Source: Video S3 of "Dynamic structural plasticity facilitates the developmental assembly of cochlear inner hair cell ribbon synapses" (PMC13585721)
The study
The authors film synaptic ribbon precursors in inner hair cells (IHCs) of short-term organotypic cultures of the neonatal mouse organ of Corti, and ask how ribbon synapses are assembled before hearing onset.

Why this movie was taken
It is part of the basic description of precursors in an untreated IHC. Mouse line Ai32-VC-KI-PSD, postnatal day 6 plus 2 days in vitro. Gray: ChR2-YFP, IHC membrane. Magenta: RIBEYE-tdTomato, expressed from an injected AAV, ribbon precursors. Cyan: PSD95-HaloTag with JF646 ligand, postsynaptic densities. White dots are probably the software's detected precursor positions; lines are their tracks, coloured by time (rainbow, blue early to red late). Single 3D view in a box frame, spinning disk, about 77 s per frame, 70 frames; printed clock runs from 0:00:00 to 1:28:40. Scale bar 3 µm.

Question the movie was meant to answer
How do ribbon precursors behave over time inside the IHC, and does this depend on where they are relative to the membrane and the postsynaptic label?

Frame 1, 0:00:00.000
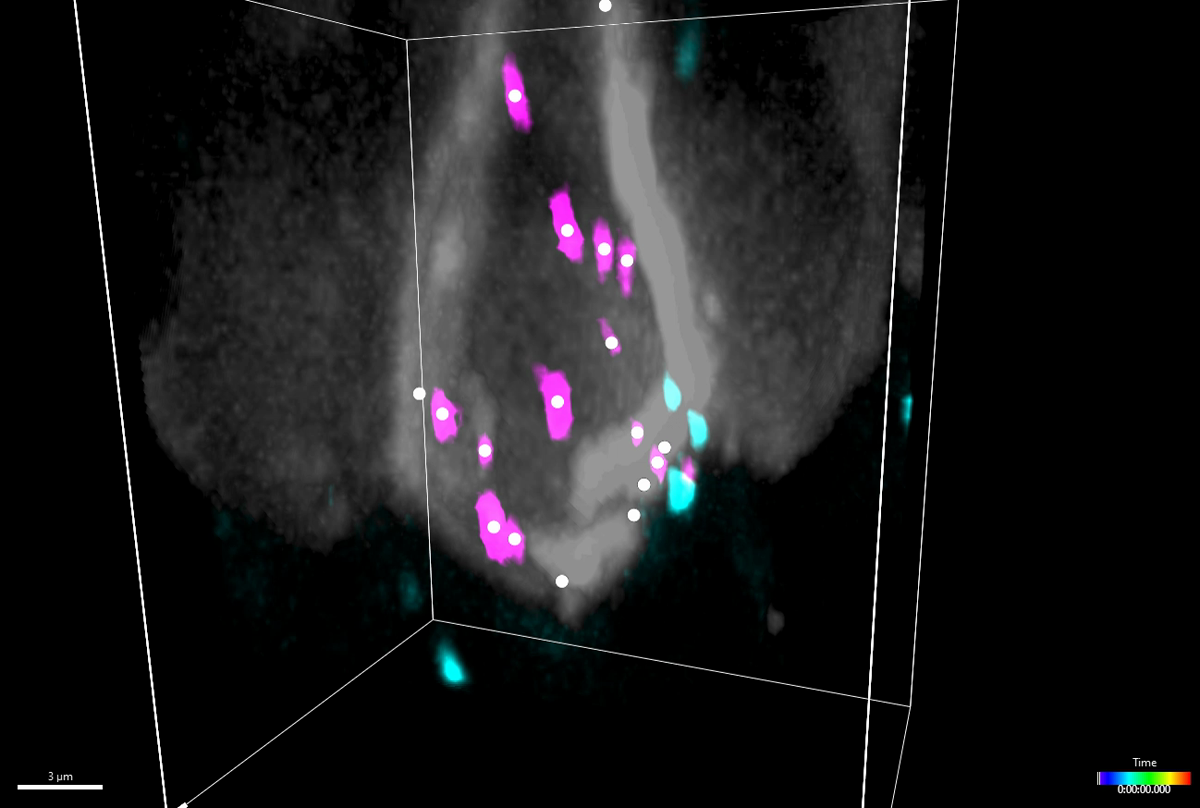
This inner hair cell is still assembling its output synapses, with RIBEYE held in many separate precursors rather than only at finished contacts. RIBEYE is the main scaffold protein of the ribbon, which tethers vesicles at the presynaptic active zone. Across the cleft, PSD95 marks the postsynaptic densities of spiral ganglion neuron boutons. In other work on developing hair cells, precursors travel partly along microtubules and both fuse and divide (PMC11042220), until fewer, larger ribbons remain at active zones (PMC12286606), anchored by bassoon (PMC12799213). The recording can test whether precursor mobility, fusion or separation depends on nearness to the membrane and to a postsynaptic partner.

At the start, ChR2-YFP outlines the cell's tapering basal part between its neighbours. Several precursors, some large, lie in the interior, apparently away from the membrane, so size alone does not indicate docking. Two touch near the basal membrane and could be about to fuse, have just separated, or simply overlap in this 3D view. Small precursors gather near three PSD95 patches on one basal flank, and RIBEYE overlaps one patch, probably a nascent synapse. The other two patches have no obvious RIBEYE partner, though dim or hidden precursors are possible. The precursors' elongation probably reflects poor axial resolution. Motion cannot yet be judged.

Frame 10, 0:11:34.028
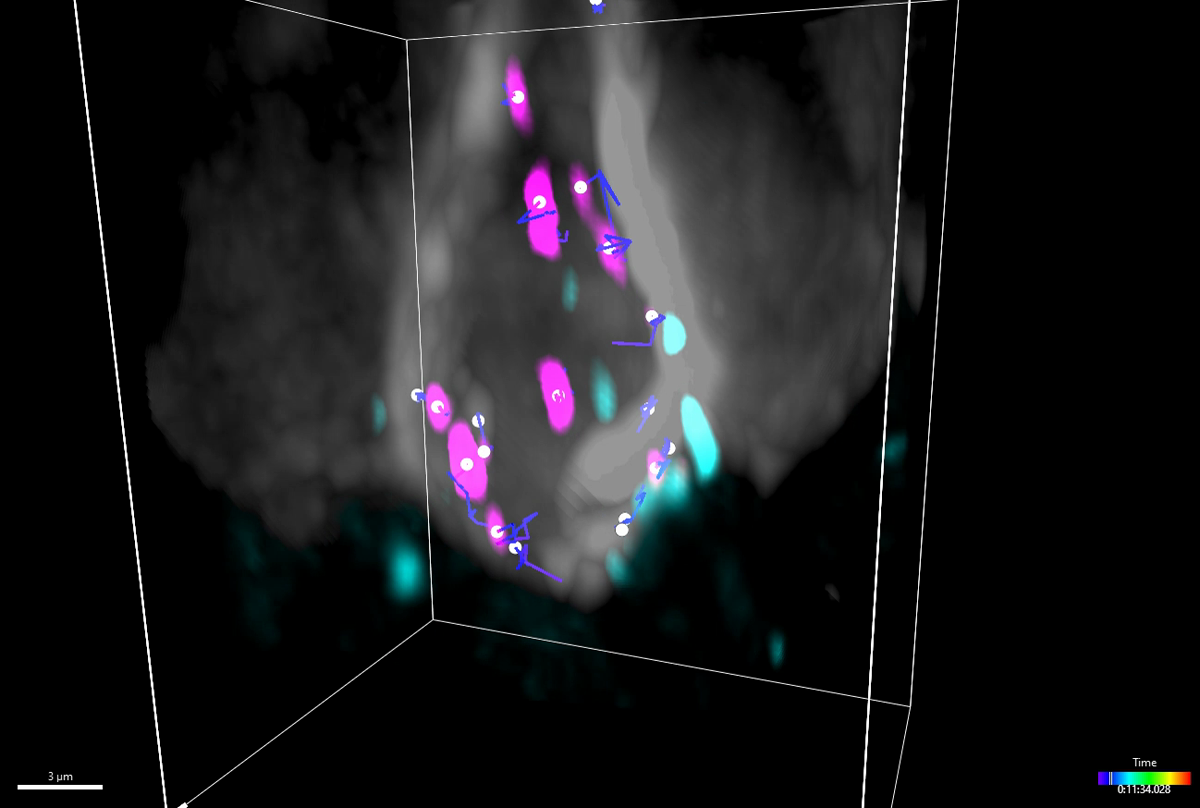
The precursors turn out to be mobile, and they separate as well as meet. The touching basal pair comes apart within the first 77-s interval, its centres going from about 0.9 to 1.9 µm. The smaller stays near the base, while the larger later travels over 2 µm up the flank, mostly between 5 and 8 min, reaching another precursor without visibly merging. That burst between quieter periods could be motor-driven transport on microtubules, but nothing here labels them. In other inner hair cells, precursors off microtubules moved faster on average than those on them (PMC11042220), so a fast step alone does not prove a motor.

Beside the opposite membrane, two precursors form one body from about 4 to 6.5 min. By 7:43 two tracked positions lie about 3 µm apart along the wall, the apical one dim. Fusion followed by fission or simple overlap would both fit.

A dim interior precursor reaches the membrane by about 2.5 min and remains there, as expected for capture, although the nearest bright PSD95 then lies over 3 µm away. RIBEYE beside the basal PSD95 cluster also moves little, but so does a large interior precursor, so low mobility alone does not prove anchoring. PSD95 patches fluctuate too much to show new synapses.

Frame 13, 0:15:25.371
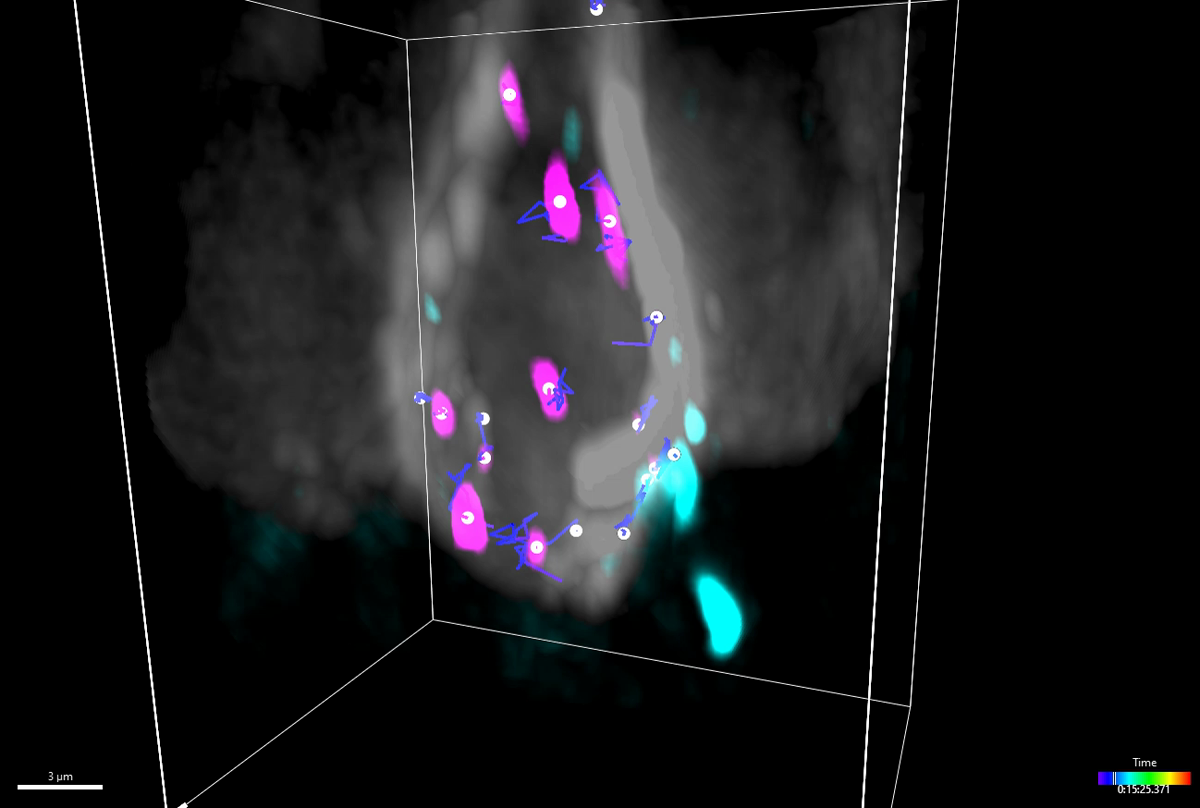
Precursor transport in this hair cell reverses direction. The large precursor that had climbed the flank drops about 1.7 µm back toward the base, almost all within one 77-s interval, then pauses. It leaves both its upper neighbour and a small precursor behind, so contact there had not become fusion. A jump between pauses again could be motor transport. Since microtubules in these cells appear to run mainly apicobasally with one polarity (PMC11042220), a reversal would then call for opposing motors, or for precursors that move while unattached. The small basal precursor meanwhile moves over 1 µm toward the cell's pole.

Beside the opposite membrane, the displaced precursor returns basally and joins its partner in one elongated body, now tracked as one. This could be fusion, but the pair resolved after an earlier merger, so it must persist to count.

A faint tracked precursor approaches the RIBEYE beside the basal PSD95 cluster and stays close, perhaps captured. The dim membrane precursor higher up holds position while its neighbouring PSD95 patch fades, so its retention does not appear to need steady, bright PSD95 opposite.

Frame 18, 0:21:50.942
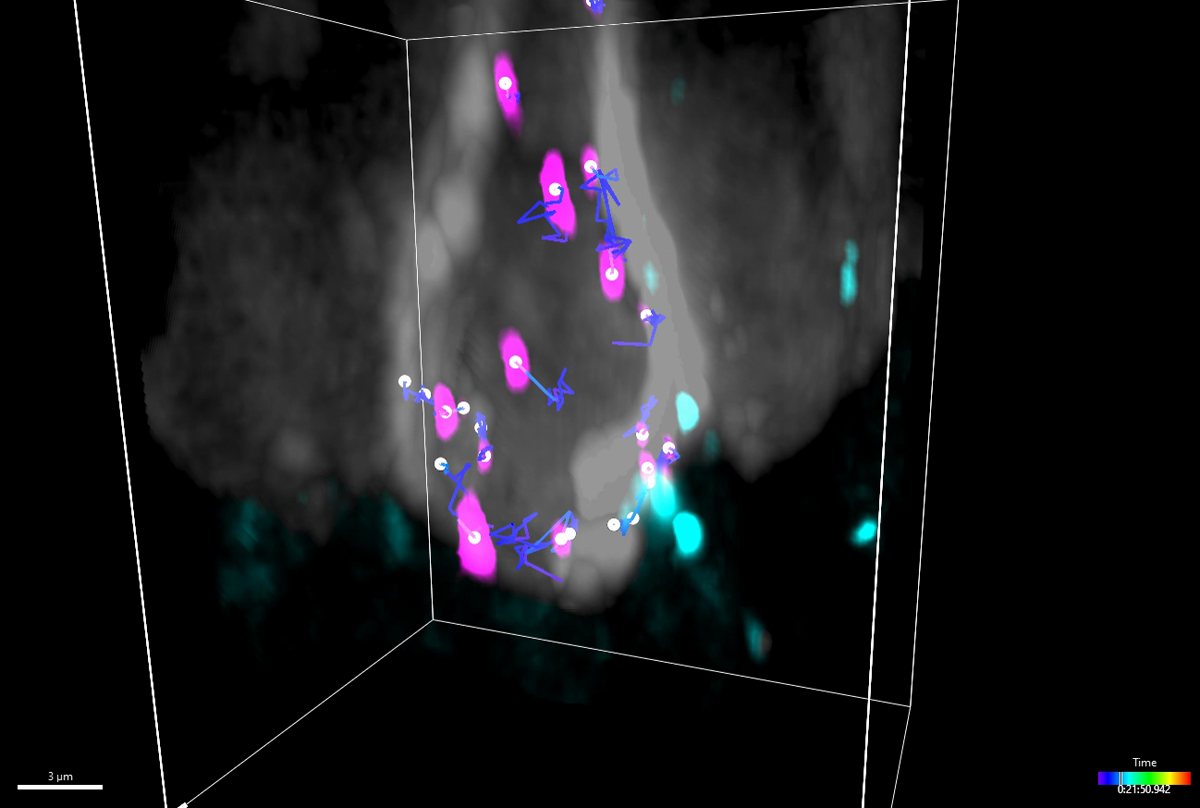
The joined pair beside the opposite membrane had not stably fused. It resolves into two RIBEYE bodies by about 16:42, and these move apart along the wall, one apically and one basally, to nearly 4 µm between centres. A fused precursor that divided would look the same as two that were briefly tethered or overlapping, but their contact was reversible, so meeting is not yet assembly.

The mid-cell interior precursor changes little until 20:33, then jumps about 2 µm within one 77-s interval. Its earlier stillness was therefore a pause rather than permanent anchoring; the abrupt run again suits motor transport, although release from a tether is possible. The small basal precursor also makes a short excursion away from the pole and back.

RIBEYE beside the basal PSD95 cluster stays within well under 1 µm, consistent with local retention. PSD95 patches appear along the wall near the dim membrane precursor around 18–21 min but do not last in place, so they are not evidence of a new synapse; that precursor again holds its position.

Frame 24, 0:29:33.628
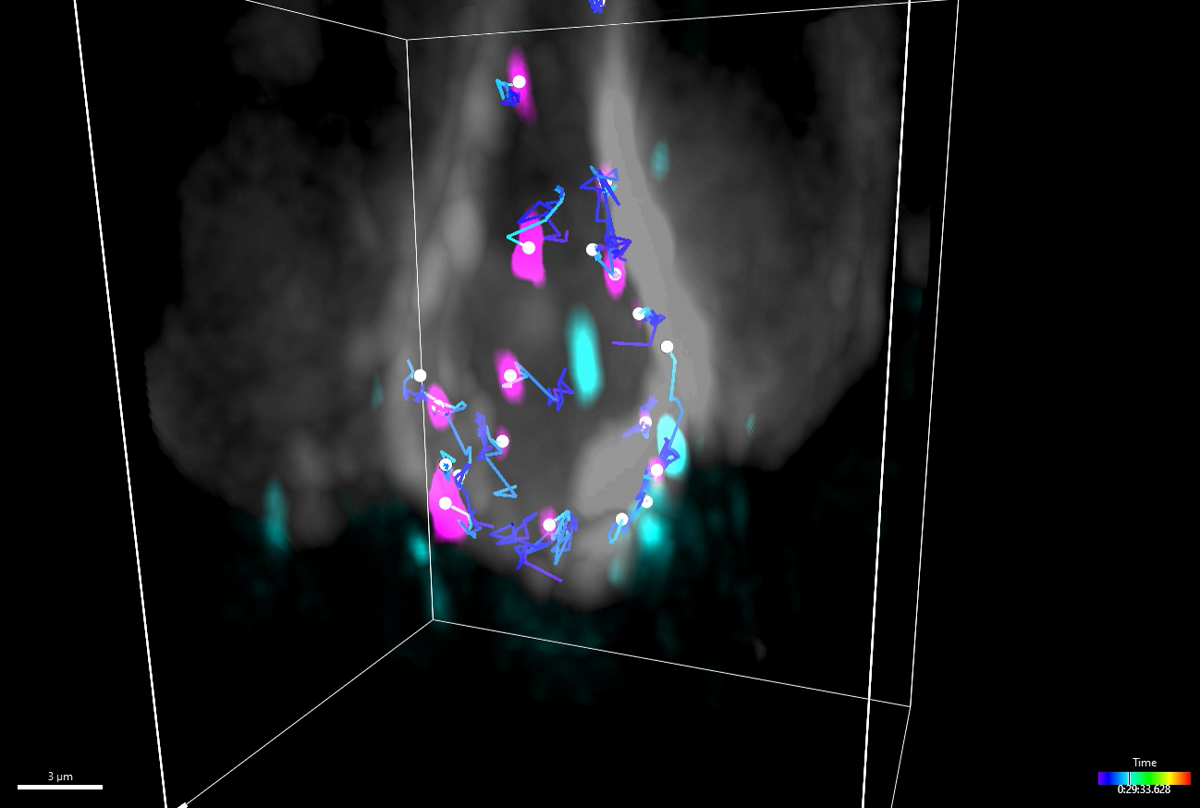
Pausing and running now look like a general property of the interior precursors. The large upper one, previously among the stillest, stays put until about 25:42, moves over 2 µm deeper into the cell by 28:16, then turns basally. This takes at least two 77-s intervals, so the move is a succession of steps; motors are one possible driver. Its earlier stillness was not anchoring, whereas the mid-cell precursor has paused after its jump. The largest basal precursor drifts about 1.5 µm up the flank.

Being near the membrane does not fix a precursor either. A small one tracked beside the basal PSD95 cluster climbs over 3 µm along the wall, although its RIBEYE becomes too faint to confirm its identity. Its neighbour at that cluster and the dim membrane precursor higher up stay within well under 1 µm, consistent with tethering. The separated pair has not rejoined.

PSD95 patches keep shifting; the one appearing over mid-cell only at 29:33 probably lies in front of or behind the hair cell.

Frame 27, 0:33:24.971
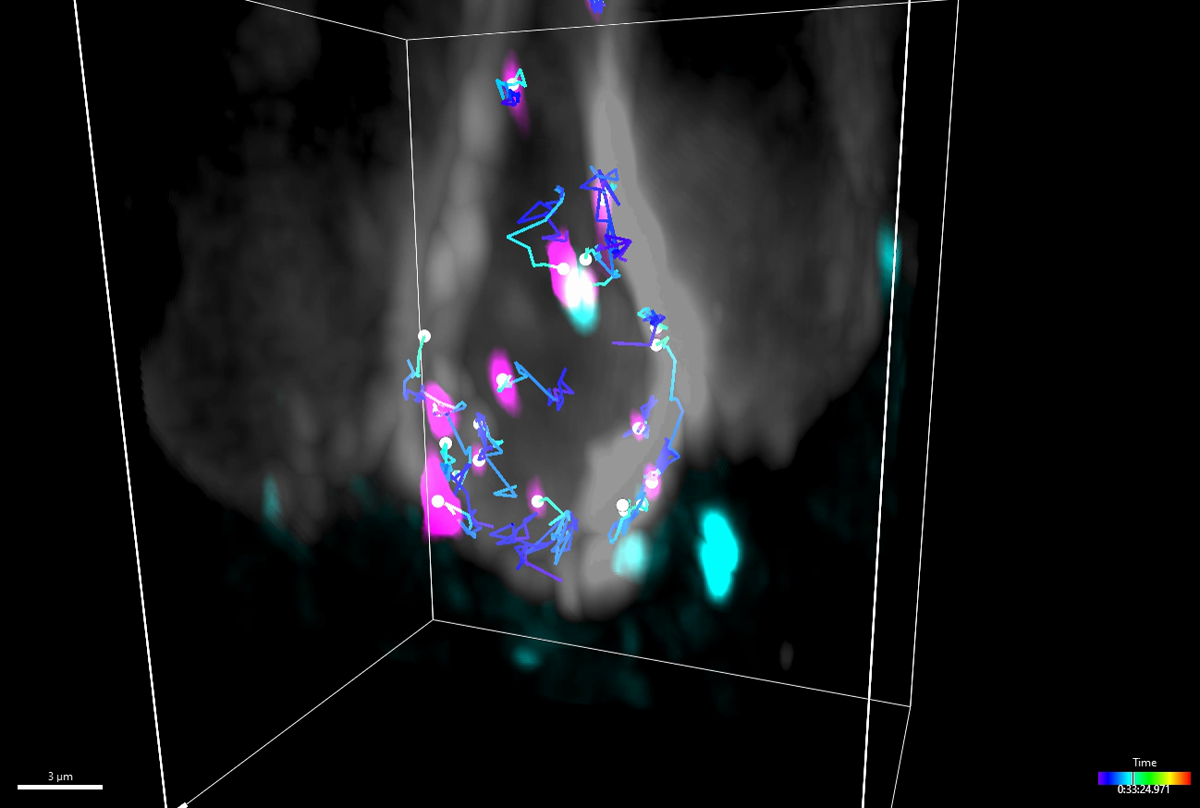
Two precursors in this hair cell converge from opposite sides. The large upper one keeps travelling obliquely basally, about 1.5 µm in successive steps of roughly 0.5 µm, while the lower member of the separated pair leaves the wall and moves inward about 1.3 µm. They touch by 33:24, yet still look like two bodies. Short directed steps suit motor transport. Contact could precede fusion, but earlier contacts reversed, so it must persist to count. The wall precursor's departure also shows that a place beside the membrane can be given up.

PSD95 overlaps this contact only in the last frame. Because PSD95 lies outside the hair cell, this is either overlap in depth or contact near the front or back membrane, so "interior" in my earlier notes describes only the viewed plane.

On the basal flank, RIBEYE stays within about 0.5 µm although bright PSD95 beside it disappears and a patch appears farther out. Dimmer PSD95 remains along the flank, and the rendered version of this recording (Video S2) keeps postsynaptic surfaces there, so a continuing contact could still be what holds it.

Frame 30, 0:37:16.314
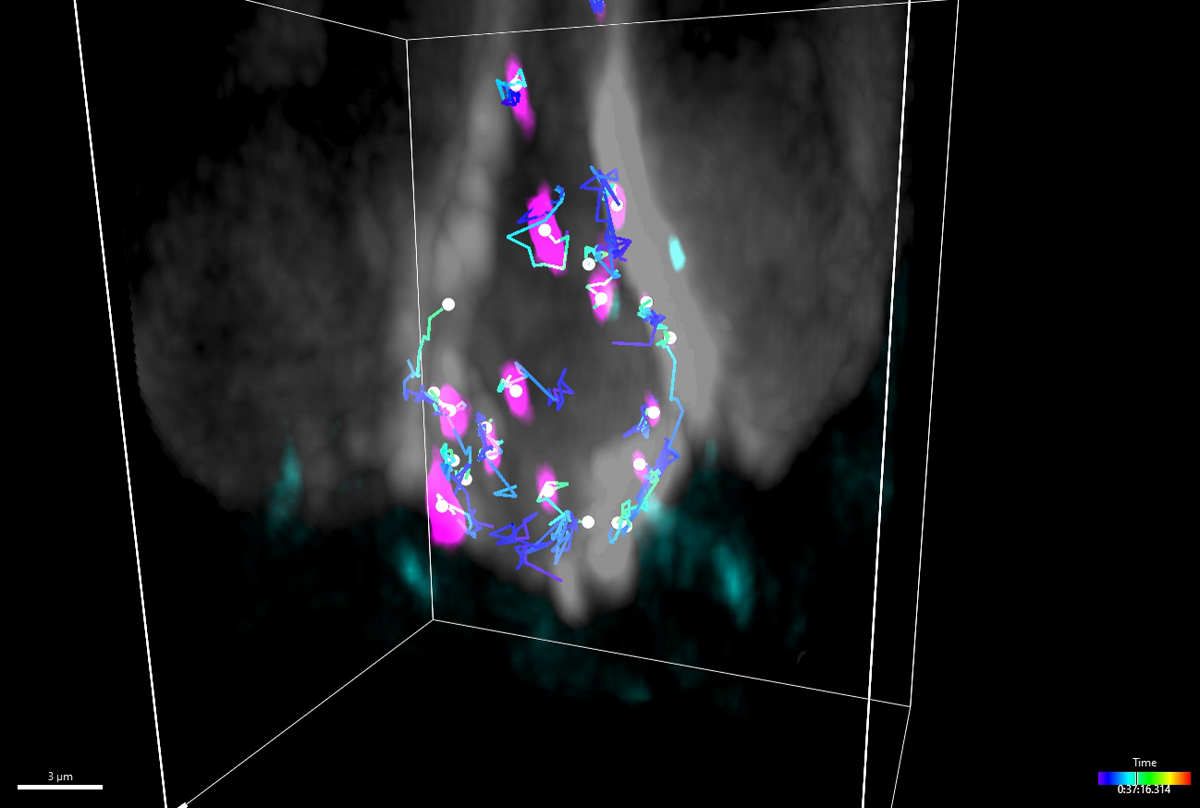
Contact between the two converging precursors proves reversible: they separate within one 77-s interval, before 34:42. The upper one reverses about 1.2 µm apically, while the lower retreats about 1 µm toward the wall it had left. Their centres end about 3 µm apart, with two distinct RIBEYE bodies, so this was a failed fusion, a brief tether or overlap in depth. Opposite departures suit separate motor-driven runs better than whole-cell drift.

The basal-flank RIBEYE shows that local retention is loose. Its lower precursor holds until 34:42, then shifts about 0.7 µm inward by 35:59 and stays there, as the bright PSD95 patch beside the base fades. The upper one instead moves about 0.7 µm toward the wall earlier. Loss of a postsynaptic partner is a doubtful trigger for the lower one's shift, because dimmer PSD95 stays on this flank and Video S2 still renders surfaces beside it.

The PSD95 that covered the contact is gone by 34:42, and another patch over mid-cell is equally brief. Such short-lived signals are probably not stable postsynaptic densities, so the earlier overlap is weak evidence for synaptic contact.

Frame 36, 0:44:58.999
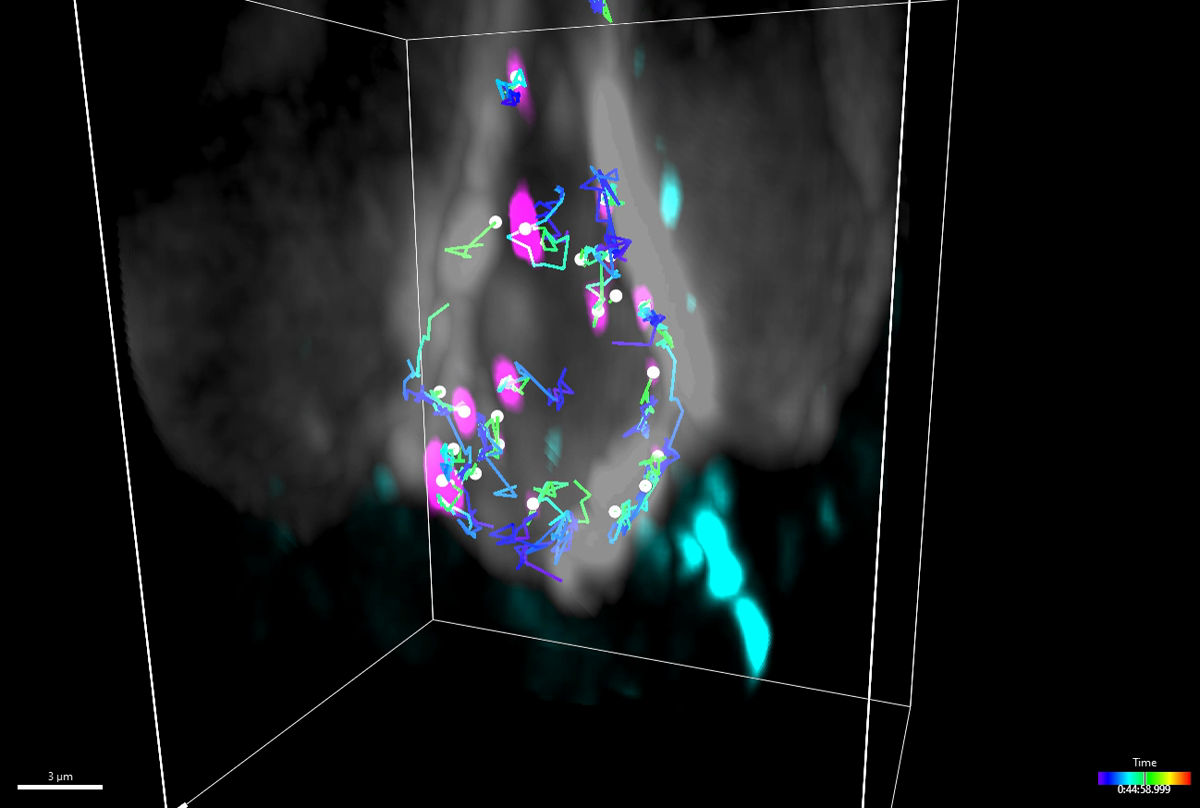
Precursors in this hair cell now mostly make short moves without visibly fusing. The pair that failed to fuse stays apart: the lower one runs about 1 µm basally by 41:07, then partly returns. The largest basal precursor climbs about 0.8 µm toward its upper neighbour, mainly before 41:07, but they remain separate. Short reversals suit weak tethering or opposing motors.

On the basal flank, the lower precursor returns about 0.6 µm to the wall by 41:07. The brightest PSD95 then lies some 4 µm farther out, but dimmer label stays beside the flank, so this loose back-and-forth may take place next to a persisting contact. The upper one shifts about 1 µm apically between 42:24 and 43:41, but its RIBEYE is faint.

The dim membrane precursor higher up holds its place as its RIBEYE brightens from 43:41, and the small basal precursor fades after about 41 min. Gain and loss of RIBEYE could explain this, as could movement in depth. A much larger RIBEYE signal seen only at 42:24–43:41 lies beyond the upper membrane, so it probably belongs to a neighbouring cell or another plane. The bright PSD95 chain at 44:58 lies away from the hair cell's precursors, so it is not evidence of a new synapse.

